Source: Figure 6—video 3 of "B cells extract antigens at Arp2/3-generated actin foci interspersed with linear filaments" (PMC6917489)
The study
The authors place B cells on plasma membrane sheets (PMSs), soft membranes left on glass after sonicating HEK293T cells and loaded with a surrogate antigen. They image actin in the contact (the immune synapse) and test how actin polymerization pathways contribute to taking antigen off the membrane.

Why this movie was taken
It is one of a set comparing an untreated-solvent control (DMSO) with inhibitors. Here a human Ramos B cell expressing Lifeact, which labels F-actin, sits on a PMS loaded with anti-IgM F(ab')2 and is treated with CK666, an inhibitor of the Arp2/3 complex, which makes branched actin. The lipid dye DiI labels the PMS, not the cell; local, changing increases in DiI brightness report deformation of the sheet, though some bright DiI structures can pre-exist. TIRF time-lapse. Left: DiI (grey); middle: Lifeact (grey); right: overlay, DiI magenta, Lifeact green. Clock in minutes:seconds, 00:00 to 04:52. No scale bar is visible.

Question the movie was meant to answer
With Arp2/3 inhibited, does the cell deform the membrane under it, and if so, what shape, location and movement do the deformations have relative to F-actin?

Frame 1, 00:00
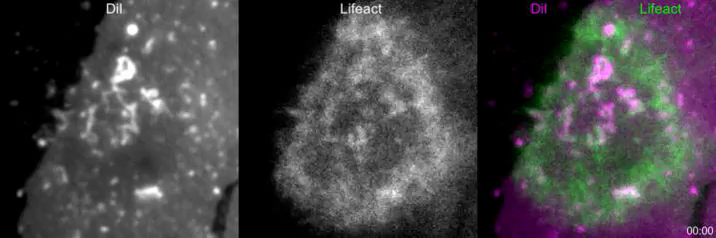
A Ramos B cell is gripping a soft antigen-bearing membrane, with its B cell receptors free to bind the anti-IgM on the sheet. In B cells generally, receptor engagement triggers actin remodelling that spreads the contact, gathers antigen and, with myosin II, generates forces that pull antigen-bearing membrane toward the cell for internalization. Arp2/3 builds the branched networks behind spreading lamellipodia and actin foci, while formins build linear filaments. CK666 removes much of the branched input, so the movie tests whether the remaining actin can still deform the sheet.

The synapse is already established at clock 00:00. The cell has spread to the sheet's edge, and its F-actin forms a broad, diffuse peripheral band with a few short spikes, around an actin-poor interior that still holds small patches. At the sheet's free edge, spikes lie along short DiI projections, so actin and bent membrane already coincide there. Linear, formin-made filaments could account for the spikes, but that is a guess.

Under the cell, the sheet carries branched, thread-like and ring-shaped DiI structures, concentrated in the interior and toward one end of the contact. Lifeact is modestly enriched along most of them, roughly 20-30% above the immediate surroundings, less at the ring and about 40% at a bar near the opposite margin. They are larger than the puncta on uncovered sheet, suggesting deformation by the cell, but one frame cannot exclude pre-existing folds. Growth or movement would be the test.

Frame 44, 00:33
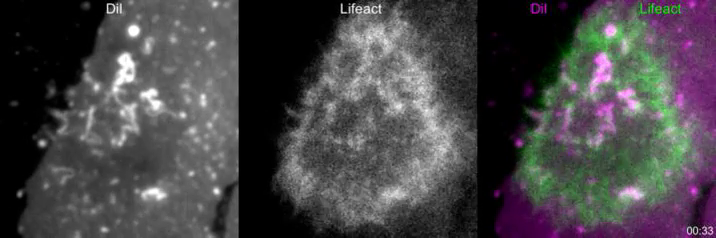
The cell is actively reshaping the sheet even with CK666 present. The DiI ring gradually loses most of its open centre and becomes a narrower, kinked strand, and the bar near the opposite margin shortens slightly and begins to arch. A fine thread also becomes clearer, running outward from the cluster beside the ring. Puncta on uncovered sheet barely move, which argues against focus drift and meets the earlier test for at least these structures. The branched threads mostly hold their layout, so some may be stable or pre-existing folds.

F-actin remodels faster than the membrane. The central patches fade, while the peripheral band persists and interior strands shift around actin-poor gaps. Weak local enrichment nevertheless stays along the threads and the cluster beside the ring, is slight at the ring itself, and is strongest at the bar. Pulling by residual linear filaments and myosin II, acting through receptor-bound antigen, is a plausible cause, but neither formins nor myosin are labelled; elastic relaxation of stretched membrane could also narrow the ring. Antigen itself is not imaged, so internalization cannot be judged.

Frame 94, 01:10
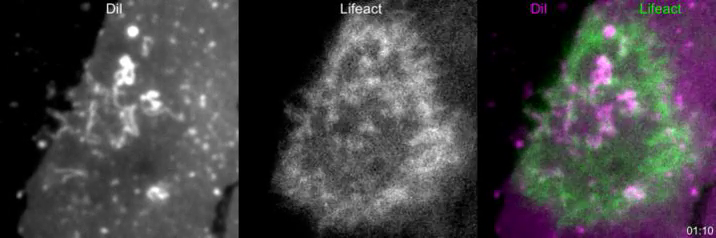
The cell keeps remodelling the sheet under CK666, but slowly and locally. The former ring, last seen as a kinked strand, gathers into a compact double loop, and the bar near the opposite margin rounds up. Near the sheet's free edge, a short hairpin of DiI gradually lengthens into a thin, bent thread, with moderate Lifeact along it. Since uncovered puncta stay put, these are probably real deformations, some contracting while another extends. The branched threads again largely keep their layout, so the cell exerts little net transport on them.

F-actin turns over more quickly. A transverse arc and small foci emerge in the interior, including a patch in the actin-poor centre beside one of the DiI threads, so the earlier fading there looks like turnover, not lasting loss. The brightest part of the arc abuts the base of the double loop, so actin may be working there while the loop compacts. Late in the interval, one side of the peripheral band brightens into fan-like streaks, perhaps bundled or folded filaments, with no clear DiI counterpart. The bar's bright Lifeact neighbour dims somewhat as the bar compacts. Residual contractility or passive membrane relaxation could explain the shape changes.

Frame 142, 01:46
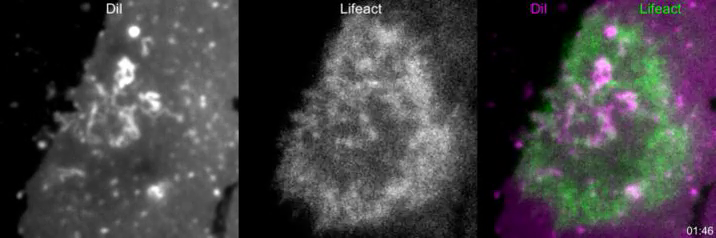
The cell now reworks the branched membrane threads that had largely held their layout. Beneath the actin-poor interior, straight threads bend and join into a scalloped, U-shaped strand, mostly late in the interval, while uncovered puncta stay put. These threads are therefore not simply fixed folds. The double loop reopens slightly, the bar near the opposite margin draws in from an elongated to a rounded form without losing DiI, and the bent thread near the free edge shortens, so deformations can partly reverse, as expected of an elastic sheet under fluctuating load.

The central F-actin patch persists, elongates and breaks into a curved chain lying roughly along the U-shaped strand, where Lifeact is about 30% above its surroundings; a second focus sits on the ring. Residual filaments could be pulling there, or assembling on already bent membrane; the overlap cannot say which. The transverse arc also persists, with bright segments against the base of the double loop, while the fan-like streaks blur into the peripheral band.

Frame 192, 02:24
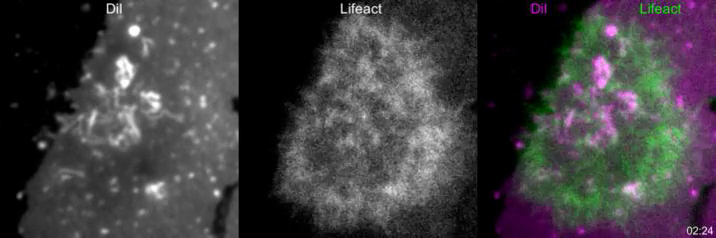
The cell keeps its grip on the sheet and makes only small, local deformations, while its F-actin keeps turning over faster than the membrane changes shape. The ring stretches into a narrower loop, and the U-shaped strand largely keeps its layout, with a short straight segment standing out more clearly. A new thin DiI thread gradually appears between the ring and the sheet's free edge, with some Lifeact beside it. The bar near the opposite margin splays into a fork and is still forked at the end. The thread near the free edge shortens further, then begins to extend again. No structure yet travels far toward the centre.

The transverse arc bows and brightens early, then breaks up, and the actin-poor interior becomes patchier and less distinct. A thin actin spike appears at the margin facing the sheet, perhaps a formin-built bundle, with no obvious DiI counterpart. In contrast, a Lifeact focus stays at the ring and another brightens at the bar. This strengthens the case that some deformations are held or worked by local actin that resists or escapes CK666, though actin could equally be accumulating on bent membrane.

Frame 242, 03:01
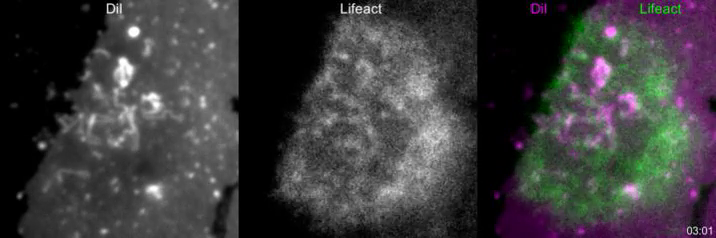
The cell is sorting its F-actin into a denser peripheral band and a more distinct interior network, while the sheet beneath deforms only locally. On the side facing the uncovered sheet, the band gradually consolidates and an actin-poor zone becomes sharper just inside it. Closer apposition to the sheet would also raise the TIRF signal there. The margin spike fades, as expected of a short-lived protrusion. In the interior, curved strands come to surround a central patch, roughly over the U-shaped DiI strand, which is remodelled slightly but stays in place.

The thread near the free edge lengthens again, and its inner end starts to extend toward the interior with a small Lifeact focus on it. The new thread beside the ring brightens into an arc, also lined by Lifeact. A curled structure beside the narrow loop opens into a clearer hook, and the forked bar compacts again while its Lifeact neighbour brightens. This repeated lengthening and compaction suggests fluctuating pulling against an elastic sheet, probably by CK666-resistant filaments with or without myosin II. The thickening band itself brings no matching wave of deformation.

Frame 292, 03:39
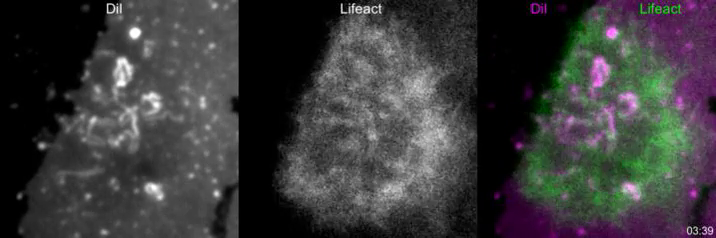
The cell draws one membrane thread inward while its peripheral actin loosens. Near the free edge, the thread straightens and lengthens, and its inner end advances toward the interior by about 7% of the contact's diameter before stopping. A Lifeact focus sits at that advancing end and moves with it, although the rest of the thread carries little actin. Local actin pulling or pushing at the end would explain this, but actin could also be gathering on the new tip; myosin II and formins are not labelled.

The F-actin band that had consolidated stays dense for much of the interval, then becomes more diffuse, and the actin-poor zone inside it partly refills. Its consolidation was therefore transient, although a change in apposition could contribute. Fine spikes reappear at the margin facing the uncovered sheet, probably linear bundles, with no clear DiI counterpart.

In the interior, the curved strands around the central patch disperse. A small Lifeact focus nevertheless persists beside one arm of the U-shaped DiI strand and ends as a short streak along it, while that arm becomes more distinct. The bar elongates into an oblique, two-lobed form with its Lifeact focus still on one lobe, and the narrow loop begins to open.

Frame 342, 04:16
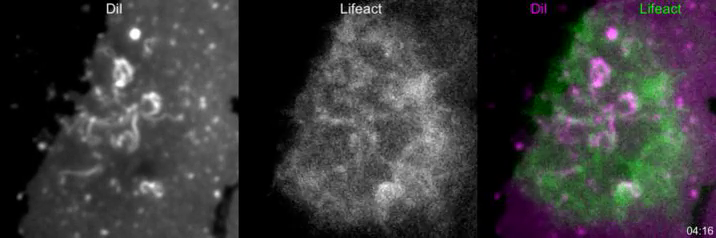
The cell now concentrates F-actin at several of the folds it is deforming. At the bar near the opposite margin, the neighbouring Lifeact focus builds gradually into a bright, rounded patch, while the oblique bar spreads into an arched, lobed form; bar and focus shift together slightly toward the interior. Filaments that resist or escape CK666 may be pulling there, although actin gathering on bent membrane remains possible.

In the interior, the single focus persists at first, then gives way to two short parallel streaks. The U-shaped DiI strand beside them curls toward a small loop. A thin Lifeact strand also strengthens across the interior, along a transverse DiI thread that has become more continuous, as a linear bundle might. In other B cells, Arp2/3 inhibition increases formin-dependent interior arcs [PMC9142150], which fits but is not tested here. The ring regains a clear open centre.

The peripheral band separates into denser patches around an actin-poor zone, with no matching wave of deformation. The thread near the free edge keeps its length but its inner end tilts, so that it bends again; the Lifeact focus stays at that end and brightens. Most folds otherwise stay in place.

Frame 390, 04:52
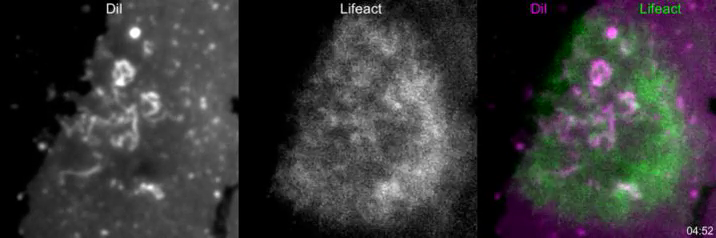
The cell keeps F-actin on the folds it is reworking and thickens its peripheral band. At the bar, the rounded Lifeact patch stays bright and broad as the arched DiI form flattens into a narrower, tilted streak, so the change of shape is not explained by loss of local actin. At the nearby hook, the curl loosens and a Lifeact focus that has been there all along looks sharper late on. The actin-fold pairings at these two sites are therefore lasting rather than passing.

In the interior, the transverse Lifeact strand dims only slightly along its DiI thread. The paired streaks weaken into faint patches, yet the adjacent U-shaped strand's arm stays and straightens, so a bright streak is not needed to keep this fold, although modest Lifeact enrichment remains on it. The ring widens into a rounder, clearly open loop. The peripheral band becomes continuous again on the side facing the uncovered sheet. The thread near the free edge keeps its bent shape, with the Lifeact focus still at its inner end.

Through to the end, under CK666, the cell makes persistent, partly reversible and mostly stationary deformations, probably through Arp2/3-independent filaments or incompletely inhibited Arp2/3. Antigen is not imaged in this movie, so uptake cannot be judged.

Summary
B cells use receptor-triggered actin to spread over antigen-bearing membrane and, generally with myosin II, pull on it. Here a CK666-treated Ramos cell had already spread by 00:00 and kept a similar footprint to 04:52, with a broad peripheral F-actin band around a sparser, patchy interior. Its F-actin remodelled continually: an arc and interior foci emerged by 01:10, the arc broke up by 02:24, and the band consolidated by 03:01, loosened by 03:39 and became continuous again by 04:52.

The sheet beneath changed more slowly and locally. The DiI ring compacted into a double loop (01:10), narrowed (02:24) and reopened from about 03:50. Interior threads joined into a U-shaped strand (01:46), a new thread appeared beside the ring (02:24), and a thread near the free edge lengthened inward, straightened and bent. Lifeact was modestly enriched on most folds, at least weakly at the ring, and strongest and lasting at the bar. Puncta on uncovered sheet stayed nearly still, supporting real deformation. Residual filaments, with or without myosin II, probably supplied the force.

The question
Partly answered. With CK666 present, the sheet still deforms under the cell, as rings, loops, branched threads and a bar. They lie mainly beneath the sparser interior and toward one end of the contact, plus the bar near the opposite margin. They bend, open, compact and lengthen but mostly stay in place; the clearest inward movement is the end of the free-edge thread, which advanced about 9% of the contact's diameter between 02:24 and 03:30. Folds and local Lifeact coincide throughout (correlation about 0.45, lost when one channel is shifted), and the match follows folds as they change, which a fixed signal leak would not explain. In the companion DMSO cell the deformations are more numerous and smaller, and coincide less with Lifeact (about 0.23), but that is one cell per condition on different sheets. The movie cannot show how completely Arp2/3 was inhibited, which folds pre-existed, or whether antigen, which is not imaged, was taken up.

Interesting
1. The thread near the free edge extends inward with a Lifeact focus riding on its inner end (about 02:45 to 04:52). It could be a membrane tubule or wrinkle drawn by a small CK666-resistant actin structure. The pairing is clear, cause and effect are not. Image formin and myosin IIA with DiI, cut the thread by laser, or add latrunculin or a myosin II inhibitor.

2. The ring closes and reopens (00:00, 01:10, 03:50 onward), suggesting a reversible, elastic fold rather than a committed internalization intermediate. Confidence is moderate for reversibility, low for its structure. Three-dimensional live imaging with labelled antigen, then correlative electron microscopy, would show whether it is a fold, tubule or invagination.

3. Most folds lie away from the densest peripheral F-actin, whose consolidation at 03:01 brought no matching deformation, yet each tends to carry its own small local Lifeact excess. The band may mainly support spreading or adhesion, or the sheet may be looser near its free edge. The separation is fairly clear, its cause speculative. Image sheets before cell landing, map traction, and compare contacts far from edges.

